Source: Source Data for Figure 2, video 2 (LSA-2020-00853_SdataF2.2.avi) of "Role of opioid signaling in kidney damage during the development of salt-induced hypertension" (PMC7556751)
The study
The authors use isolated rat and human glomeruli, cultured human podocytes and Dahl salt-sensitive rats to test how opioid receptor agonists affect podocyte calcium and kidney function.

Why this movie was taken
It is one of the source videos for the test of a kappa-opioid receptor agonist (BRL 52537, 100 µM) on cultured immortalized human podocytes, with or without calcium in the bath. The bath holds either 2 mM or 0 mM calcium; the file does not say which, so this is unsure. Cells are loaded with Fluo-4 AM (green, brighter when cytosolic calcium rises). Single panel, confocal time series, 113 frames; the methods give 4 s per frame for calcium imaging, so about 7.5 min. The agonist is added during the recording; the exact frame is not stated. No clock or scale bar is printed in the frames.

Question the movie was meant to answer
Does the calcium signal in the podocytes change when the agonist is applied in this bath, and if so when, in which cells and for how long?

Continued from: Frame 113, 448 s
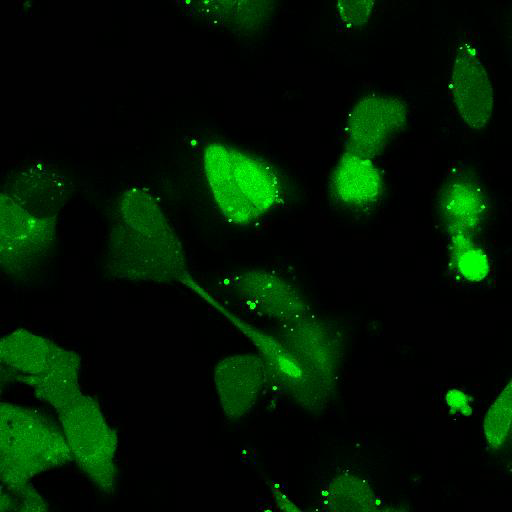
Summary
Podocytes keep resting cytosolic calcium low by extrusion and store uptake, and the level can rise through store release or entry. Through 56 s Fluo-4 stayed near baseline. A knock displaced the specimen for about 4 s, from late in the 56 s scan to late in the 60 s scan, just before a steep rise at 64 s, which reached nearly all cells by 68 s and the rest by 76 s. Many cells stayed saturated, hiding peak size. Total signal declined from 80 s and clearance spread cell by cell, reaching the central pair's lower cell only at about 340-416 s. Gaps widened from about 88 s and fastest at 128-148 s as margins retracted, spikes formed and strands parted, probably because calcium activated actomyosin. Retraction went on slowly after calcium fell, and the gaps stayed open at 448 s. Final levels differed: several cells returned to their starting brightness, contracted cells such as the central pair's lower cell stayed about 1.4 times brighter or more, and the polygonal podocyte ended at about half. The compact cell's bright core was almost as bright before the response. Thickness, dye loss, bleaching or focus probably contributes to these offsets.

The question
The movie answers this partly. Calcium changes clearly: frames at 56, 60, 64, 68 and 76 s show onset and recruitment of essentially every cell in view, with delays of seconds. Duration varies: Fluo-4 stays saturated for about 40-60 s in the broad, top and lens-shaped cells, but several minutes in the slowest cells. One upper-right edge cell probably rose a second time, from 192 s to about 240 s, without spreading. The knock at 56-60 s makes agonist arrival a reasonable guess, but no frame marks addition and no vehicle control separates kappa-receptor activation from flow or a nonspecific effect of 100 µM drug. The companion file SdataF2.1 shows only about an 8% gradual median rise and a brief local transient, against more than fourfold here. If those two files are the two baths, this one is more likely the 2 mM calcium bath, and a commentary on related work reports BRL 52537-mediated calcium influx through TRPC6 [PMC12448382]. The pairing is not stated, so the bath remains unidentified.

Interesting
First, podocytes lose contacts from 88 s and do not re-form them by 448 s, although calcium falls. In glomeruli, similar contraction might strain foot processes. I am confident of the retraction, but not its cause; fading of thin margins exaggerates it. In the companion ion-conductance video V1, a podocyte margin likewise frays and withdraws after BRL, leaving fibres. Myosin or ROCK inhibitors, a membrane marker and both bath conditions would test it.

Second, touching cells behave independently. One member of an abutting pair saturates at 64 s while its partner lags, and adjoining halves clear at different times with a sharp boundary at 156-184 s. This suggests weak coupling and cell-specific pumps, receptors or dye load. I am fairly sure of the stagger. A ratiometric, unsaturated indicator, dye-transfer tests and pump inhibitors would separate these causes.

Third, the oval nucleus of the polygonal cell's neighbour matches its cytoplasm at rest, is about 1.2 times brighter at 128-136 s, and nearly matches again by about 160 s. Nuclear calcium may clear later and could prolong transcriptional signalling. Confidence is low to moderate, because it is also brighter at onset, which suggests that the dye may report calcium differently in the nucleus. Nuclear- and cytosol-targeted sensors would decide.

